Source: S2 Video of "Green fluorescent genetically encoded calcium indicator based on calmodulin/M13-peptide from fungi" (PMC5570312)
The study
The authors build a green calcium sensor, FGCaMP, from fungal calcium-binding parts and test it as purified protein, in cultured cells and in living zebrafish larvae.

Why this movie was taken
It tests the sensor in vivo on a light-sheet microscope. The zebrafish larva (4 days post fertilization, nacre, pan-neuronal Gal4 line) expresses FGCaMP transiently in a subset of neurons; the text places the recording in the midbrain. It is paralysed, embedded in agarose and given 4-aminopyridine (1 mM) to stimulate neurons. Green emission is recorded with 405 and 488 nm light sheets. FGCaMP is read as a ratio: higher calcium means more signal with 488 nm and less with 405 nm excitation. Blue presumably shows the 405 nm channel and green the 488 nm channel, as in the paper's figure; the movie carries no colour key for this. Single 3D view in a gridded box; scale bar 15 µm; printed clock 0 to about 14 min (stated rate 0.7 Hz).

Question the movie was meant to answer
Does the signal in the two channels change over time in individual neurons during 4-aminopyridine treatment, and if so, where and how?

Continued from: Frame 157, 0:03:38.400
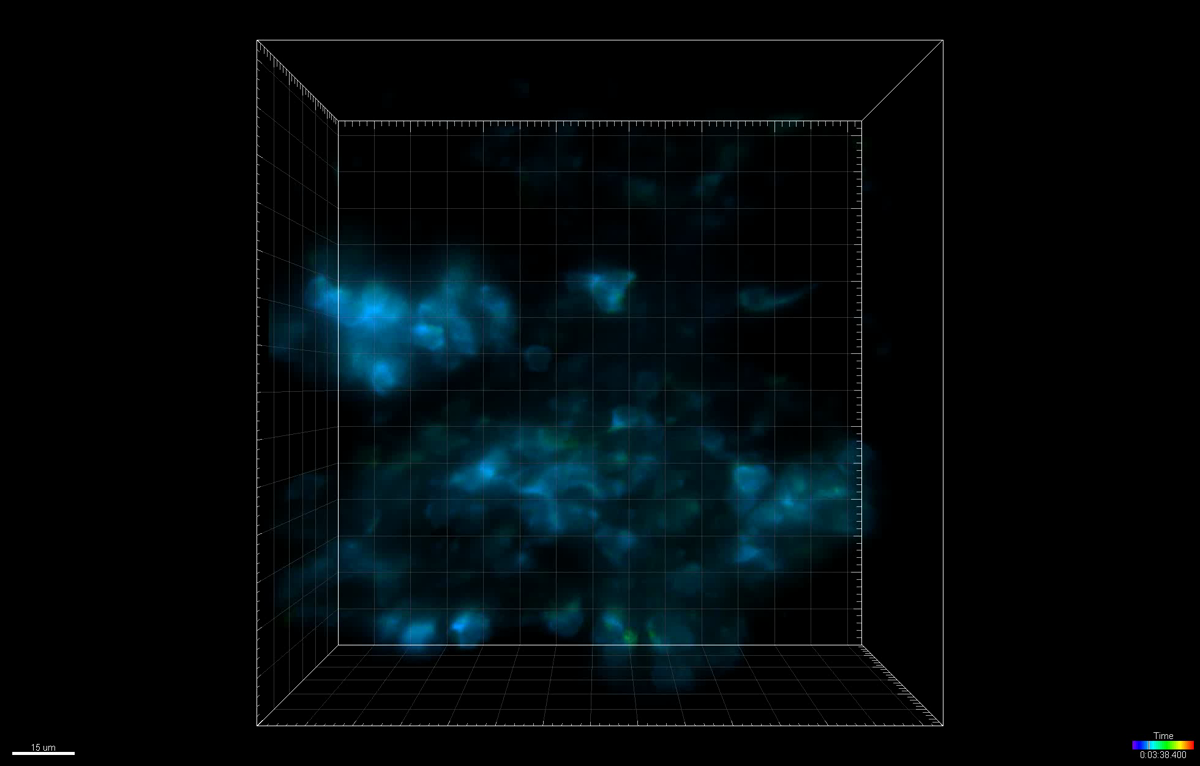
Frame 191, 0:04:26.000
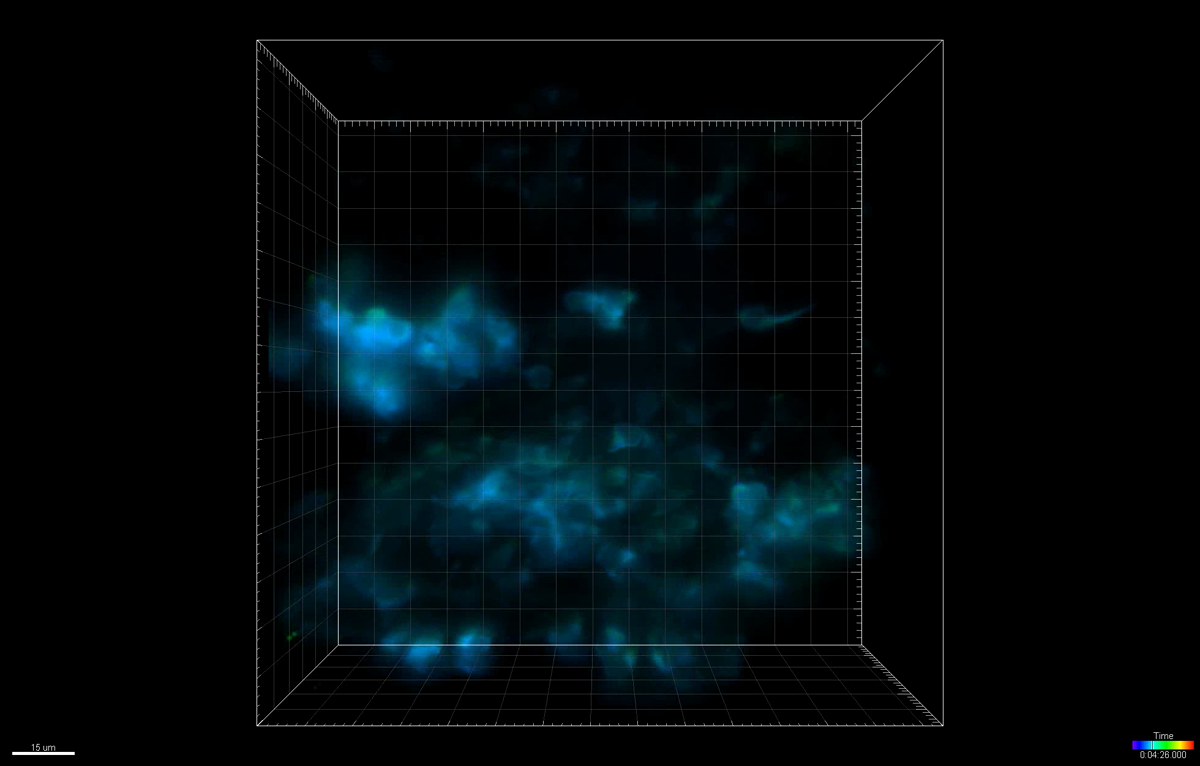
The midbrain network stays below burst threshold for another 48 s, while small calcium events appear at one site after another. Part of the central cluster's lower side gains 488 nm signal around 3:43 to 3:45 and has lost it by about 3:50. A small round cell between the cluster and the flank group is higher near 4:02 and weaker by 4:11. Around 4:18 a faint band at the cluster's upper end, away from the flank group, rises, then fades by 4:26. The weak upper-margin gain at 3:38 never grew into a larger event.

These scattered sites suggest that 4-aminopyridine keeps many neurons near firing threshold, with inhibition or synaptic depression probably limiting spread; no consistent direction of travel is evident.

At 4:26 the outlying group's upper rim shows more 488 nm signal while its interior stays 405 nm-dominated. A few cells there may be starting to admit calcium, but the tissue has just shifted about 3.5 µm, which could expose different cells, so recruitment remains unproven.

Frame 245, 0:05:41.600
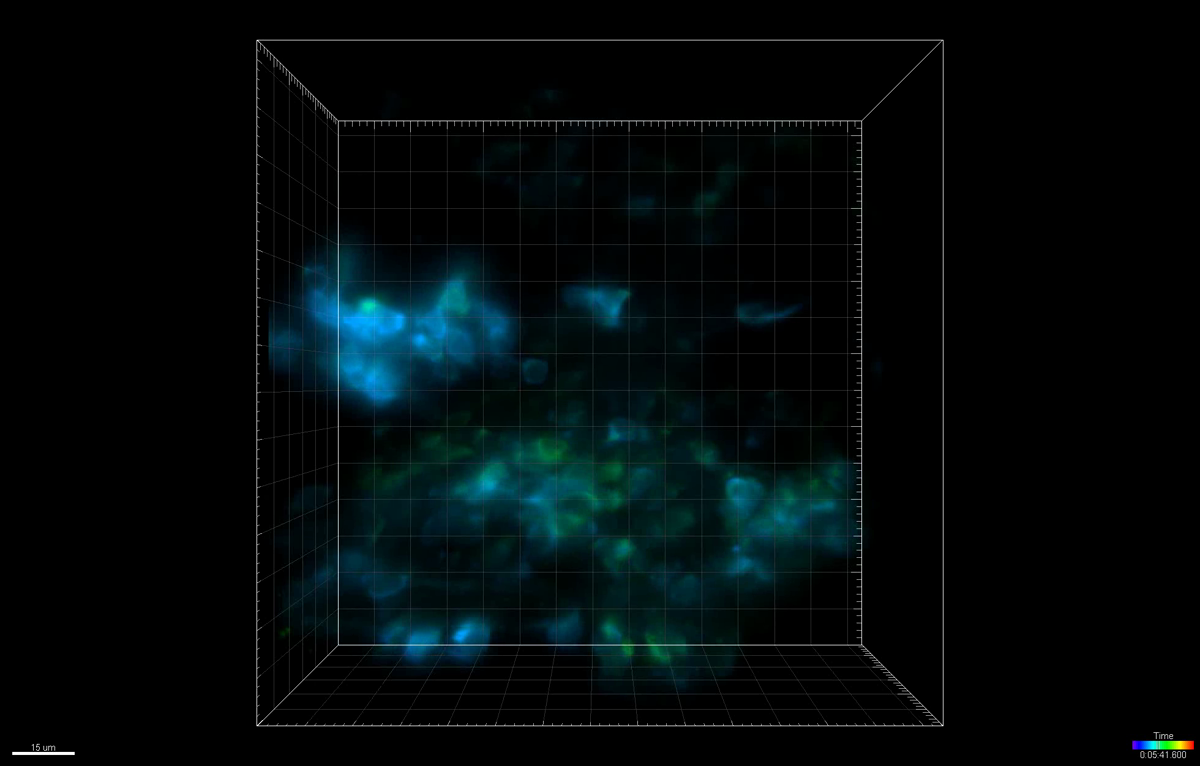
The midbrain network grows more active over these 76 s: local calcium events become more frequent and begin to overlap, though no network burst follows. The central cluster's upper margin gains 488 nm signal by about 4:39, and more of that margin follows by 4:51 to 4:57. At 5:02 activity becomes partly synchronous for the first time since the burst: the upper margin, the bright soma at the cluster's end away from the flank group, cells below the cluster, the peripheral pair and the flank group all rise within a few seconds, then mostly fall back by 5:16. A cell below the cluster rises again near 5:22 and 5:28 with part of the cluster's lower side, and by 5:42 much of the cluster is modestly raised.

The outlying group now takes part, but only through a few cells. The small rim spot seen at 4:26 persists and strengthens, making real calcium entry likelier than drift. A peaked soma nearby is raised by 5:11 to 5:16, partly falls, then rises again, while its neighbours stay 405 nm-dominated.

4-Aminopyridine is probably bringing more cells to repeated firing as synapses recover from the burst, with inhibition still limiting spread. Whether this precedes another burst is unknown.

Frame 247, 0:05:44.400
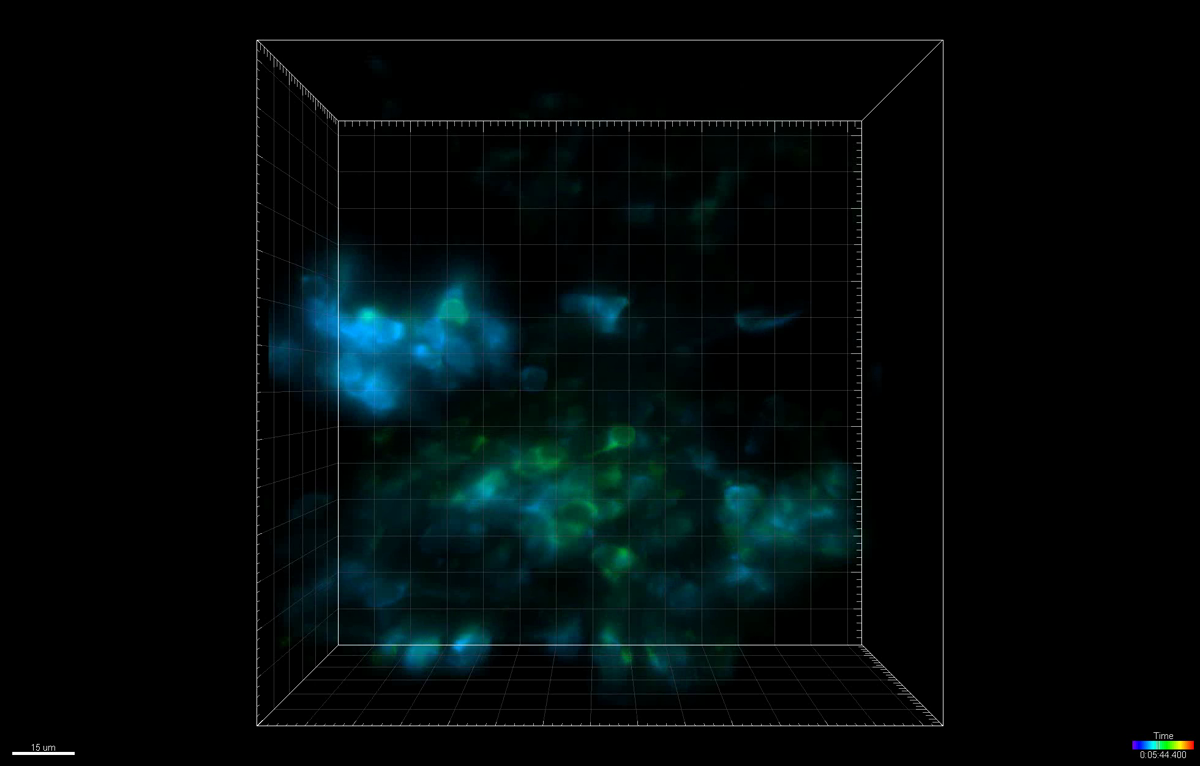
The midbrain network produces another partly synchronized event: within one 1.4 s volume, neurons at several sites admit calcium together. The clearest is a round neuron at the central cluster's upper margin, on the side toward the flank group. It flips from 405 nm- to 488 nm-dominated by 5:43.0, and the rise fills both its soma and a thin process pointing into the cluster. Its position, shape and process match the neuron that led the first wave at 12.6 s, and it had been quiet since the network burst. The jump suggests a strong spike burst, with voltage-gated channels admitting calcium in both compartments.

Upper-margin cells and a rim-bright soma in the cluster rise at the same time, as do the flank group's outer cells weakly and the outlying group's peaked soma modestly. The cell below the cluster strengthens by 5:44.4. Together with the joint rise at 5:02, this makes shared synaptic drive likelier than coincidence, though the order is unresolved.

The event stays partial. The flank cells have already fallen back and the round neuron is dimming, while most outlying cells stay 405 nm-dominated, so inhibition or weak coupling probably still limits recruitment.

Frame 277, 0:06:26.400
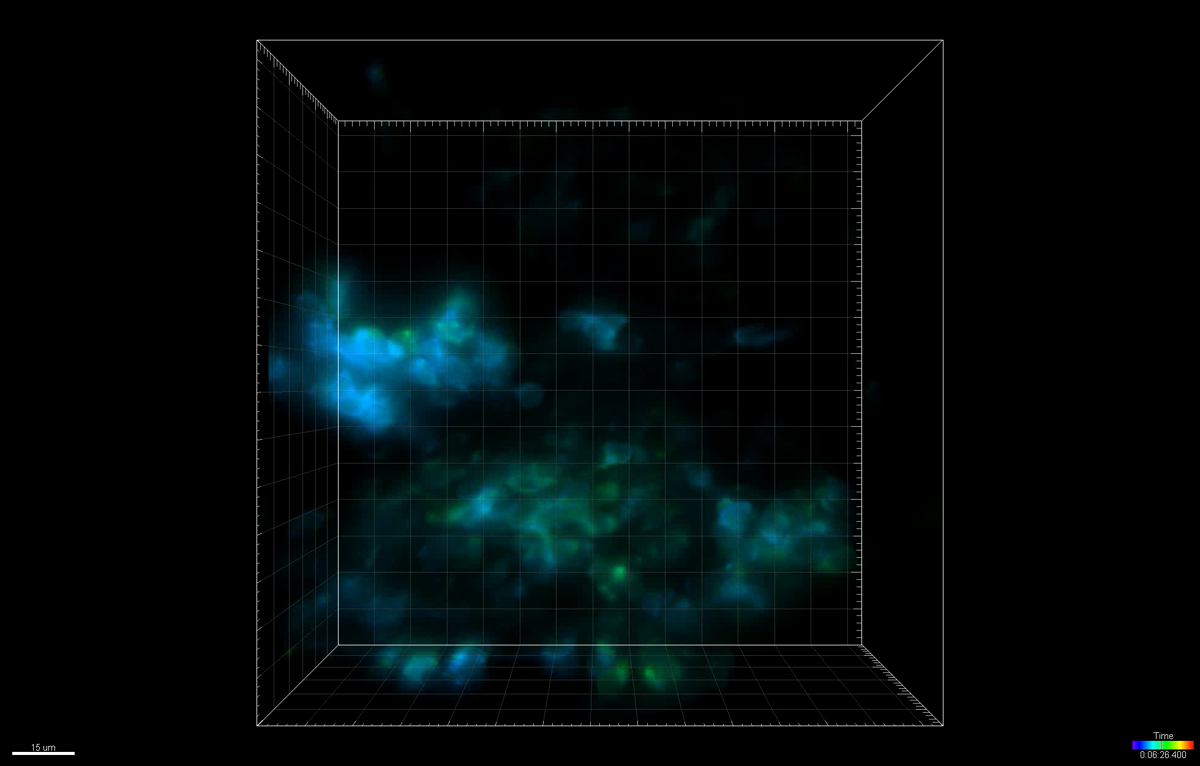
The midbrain network falls short of a second large burst, but its central cluster now reaches its highest joint activity since the first one, at about 6:00, then subsides. The round neuron at the cluster's upper margin has regained 405 nm signal by 5:51, flips back to strong 488 nm signal in soma and process at 5:57 to 5:58, and is low again by 6:05. Full recovery between events suggests separate spike bursts rather than one prolonged calcium load. The bright soma at the cluster's end away from the flank group, the lower side and cells below are raised over the same seconds, so the neuron fires within a wider rise that still stays far below the burst.

In the outlying group, the peaked soma strengthens until about 6:05, a neighbour between it and the rim spot joins, and an edge cell rises briefly. By 6:26 most have regained 405 nm signal, confirming reversible calcium entry, although most of this group never switched. Its slower course may reflect longer firing or slower clearance.

The flank group changes little, so inhibition or weak coupling probably still contains 4-aminopyridine's drive.

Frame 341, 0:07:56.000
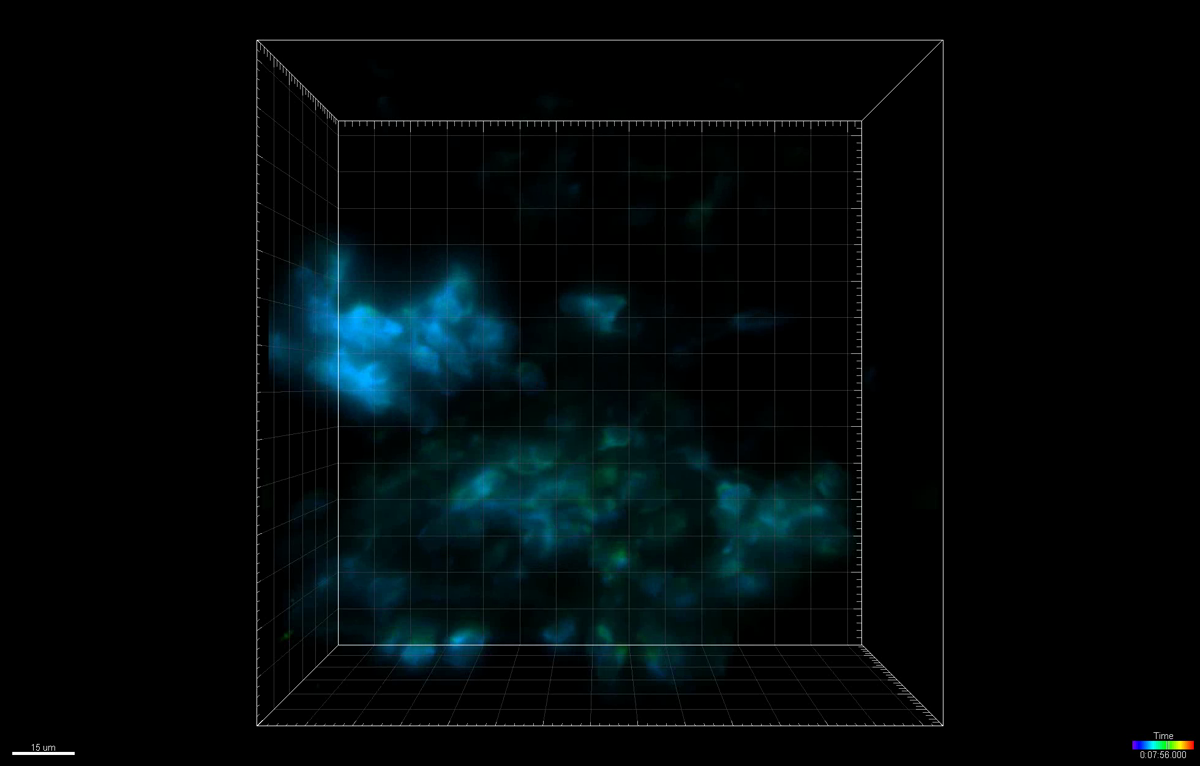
The midbrain network winds down after its partial synchronization, with no network burst in these 90 s. The outlying group finishes clearing calcium: its peaked soma is largely back to 405 nm dominance by about 6:42, while the neighbour between it and the rim spot fades more gradually and is essentially gone by 7:56.

Local events interrupt this. At 6:46 the round neuron at the central cluster's upper margin turns strongly 488 nm-dominated again and has recovered by about 6:55, while its neighbours change much less. The bright soma at the cluster's end away from the flank group then rises moderately at 6:56, flickers until about 7:11 and is low by 7:14, and the lower side toward the flank group rises at 7:17. 4-Aminopyridine probably still drives neurons to fire in turn without recruiting the circuit.

By 7:56 the central cluster and the cells below it have shifted partway toward 405 nm, suggesting lower average calcium, whereas the flank group is unchanged. Synaptic depression, stronger inhibition or sodium-channel inactivation could quiet them; altered sectioning during a roughly 4 µm drift could contribute. The cell below the cluster keeps a small 488 nm-rich spot, so quieting is incomplete.

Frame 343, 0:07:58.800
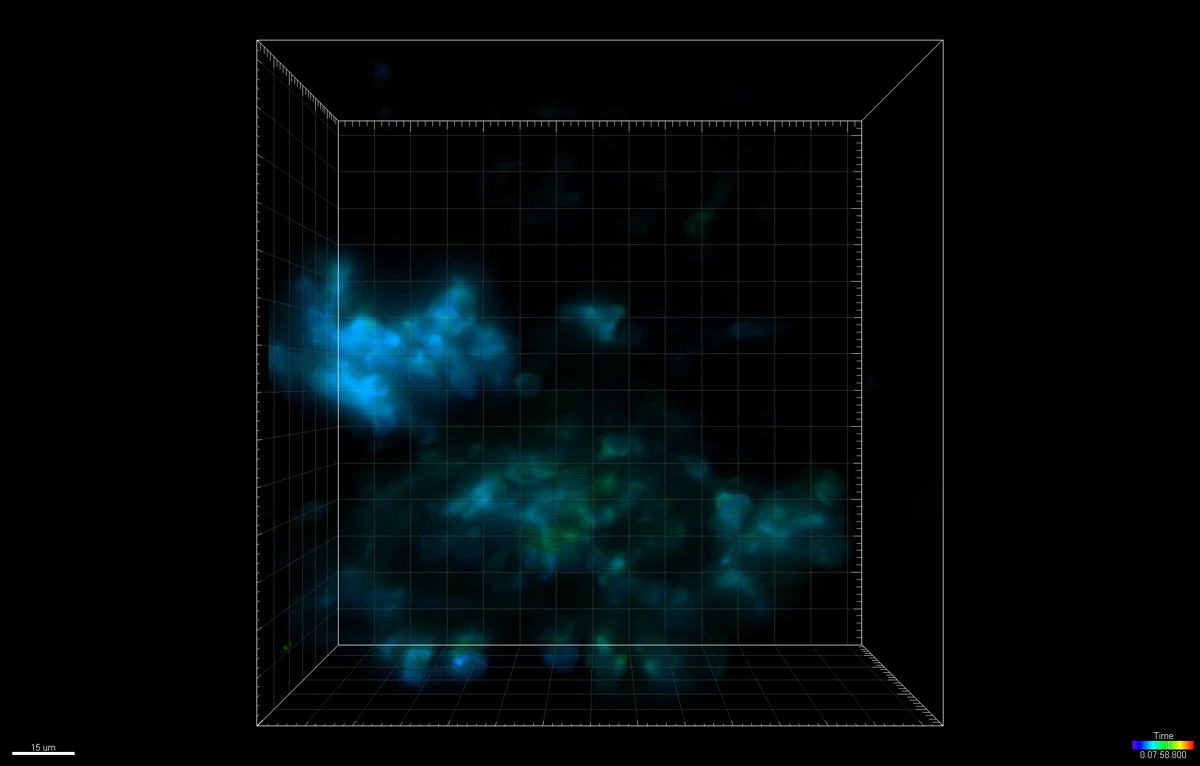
A patch of neurons on the central cluster's lower side, toward the flank group, admits calcium again, so the midbrain's quieting was only a pause there. The patch gains 488 nm signal within 1.4 s and strengthens over the next 1.4 s as its 405 nm signal fades. 4-Aminopyridine probably still lets these cells fire bursts of prolonged spikes. A rise this quick also argues against bleaching or permanent sodium-channel inactivation as the reason this patch had quieted.

The active cell below the cluster moves the opposite way: its small spot shifts toward 405 nm, perhaps as firing stops and calcium is cleared. The cluster's other end, the flank group and most of the outlying group barely change in ratio, so excitation remains local.

In the last 1.4 s all the tissue drifts about 2 µm. The patch began rising before this shift. A 488 nm-rich cap on one cell of the peripheral pair coincides with it, and the 405 nm image of both cells of the pair is displaced from their 488 nm image, so the cap is better explained by movement between the two exposures than by calcium.

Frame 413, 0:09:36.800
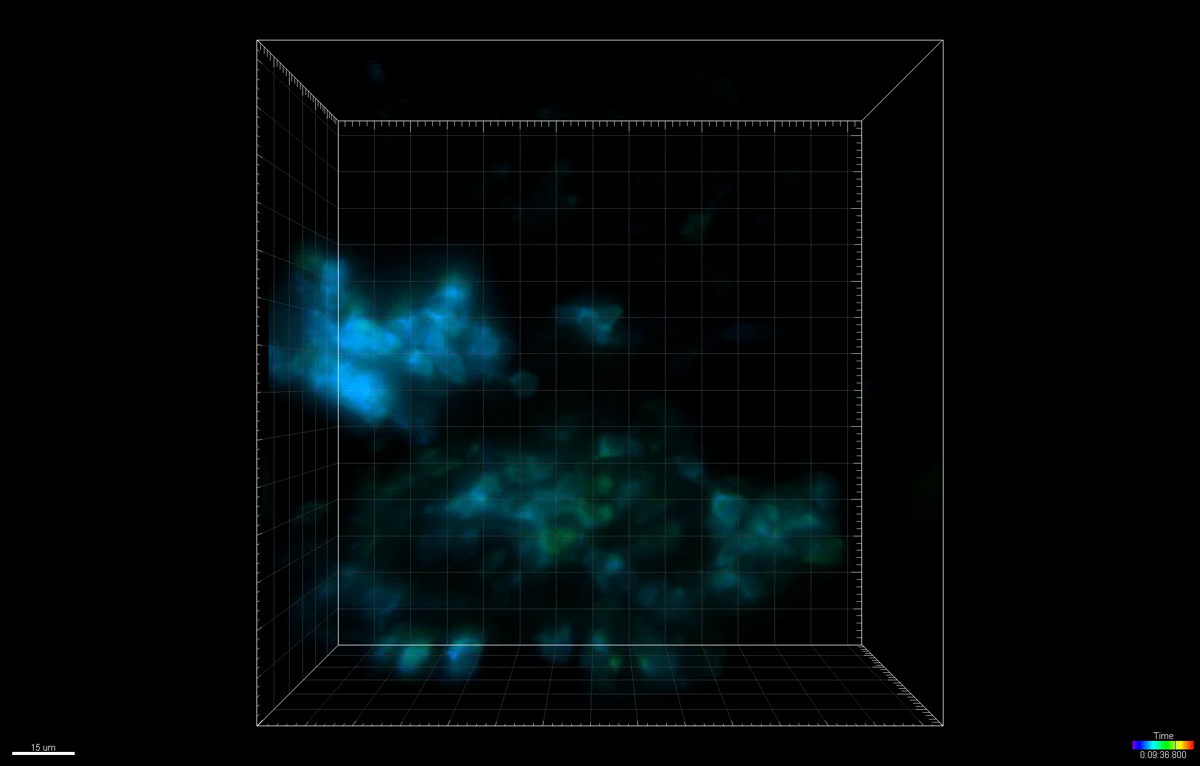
Activity in the midbrain stays local but moves between neurons, and at least one site fires again. By about 8:16 the lower-side patch has lost its 488 nm gain, while the cluster's upper margin and the soma at its end away from the flank group are raised; both have largely recovered by 8:31. Near 9:05 a single neuron at the upper margin, toward the flank group, turns strongly 488 nm-dominated while its neighbours hardly change, and it has recovered by 9:20. It is the round neuron active around 5:43, 5:58 and 6:47, after more than two minutes without a bout. By 9:37 the lower-side patch is moderately raised again.

Such returns suggest that 4-aminopyridine keeps certain excitable cells firing in bouts, each followed by calcium clearance, while inhibition or weak coupling still limits spread.

The 488 nm cap on the peripheral pair disappears at once after 7:59. A similar cap returns at 8:16 and is gone in the next volumes, too brief to tell a small calcium event from residual movement. A faint 488 nm gain at the outlying group's upper edge at 9:37 remains uncertain as well; most of that group stays 405 nm-dominated.

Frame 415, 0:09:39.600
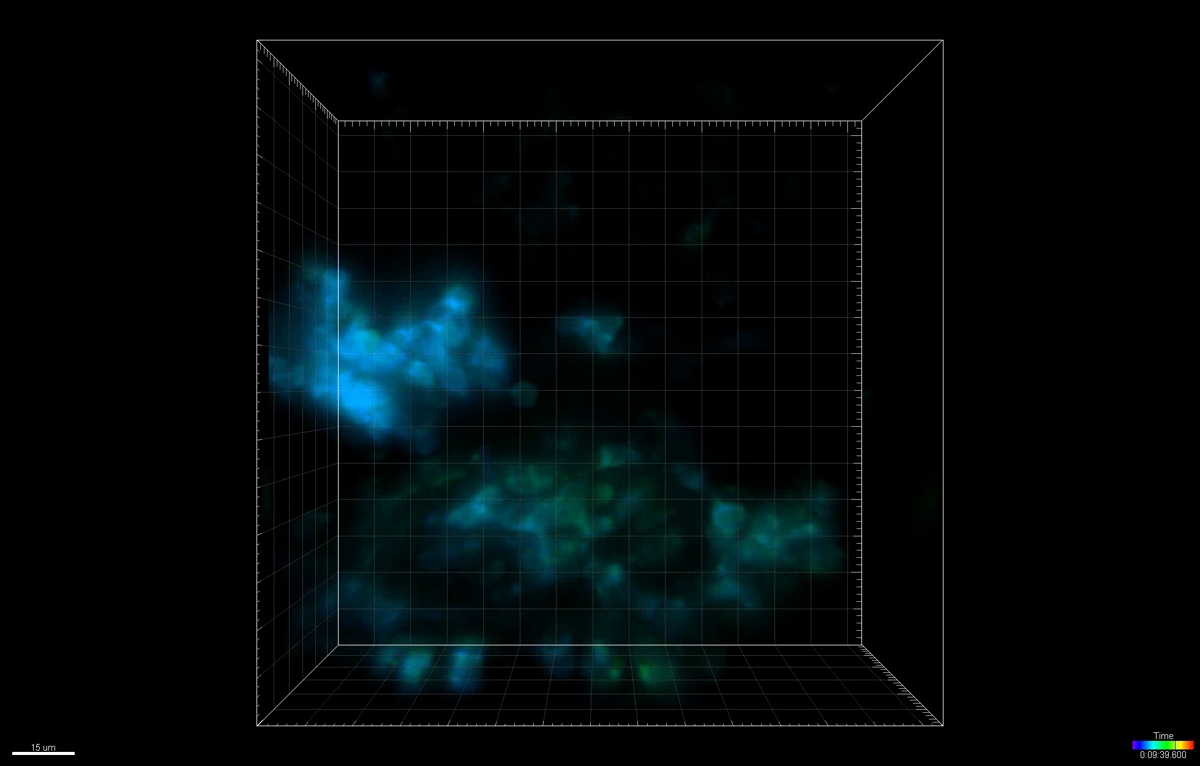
The lower-side patch of the central cluster is clearing its calcium while a cell below the cluster takes up more, so activity again passes between small sites instead of spreading through the midbrain. The patch still holds a 488 nm-rich spot at 9:38.2, but by 9:39.6 it has lost most of it. Pumps and exchangers probably restored low calcium within about 3 s of a short spike bout. The lower cell gains 488 nm signal by 9:38.2, before the patch has finished recovering, and remains raised at 9:39.6. This overlap recalls the pairing near 3:31 and would fit shared input or a weak synaptic link, although two sites made excitable by 4-aminopyridine could also coincide by chance.

All the tissue drifts about 3 µm, which may alter sectioning but hardly explains opposite changes at two sites. The outlying group's faint upper-edge gain weakens without spreading, so it remains unproven. A slight 488 nm gain at the cluster's upper margin is also too small to call.

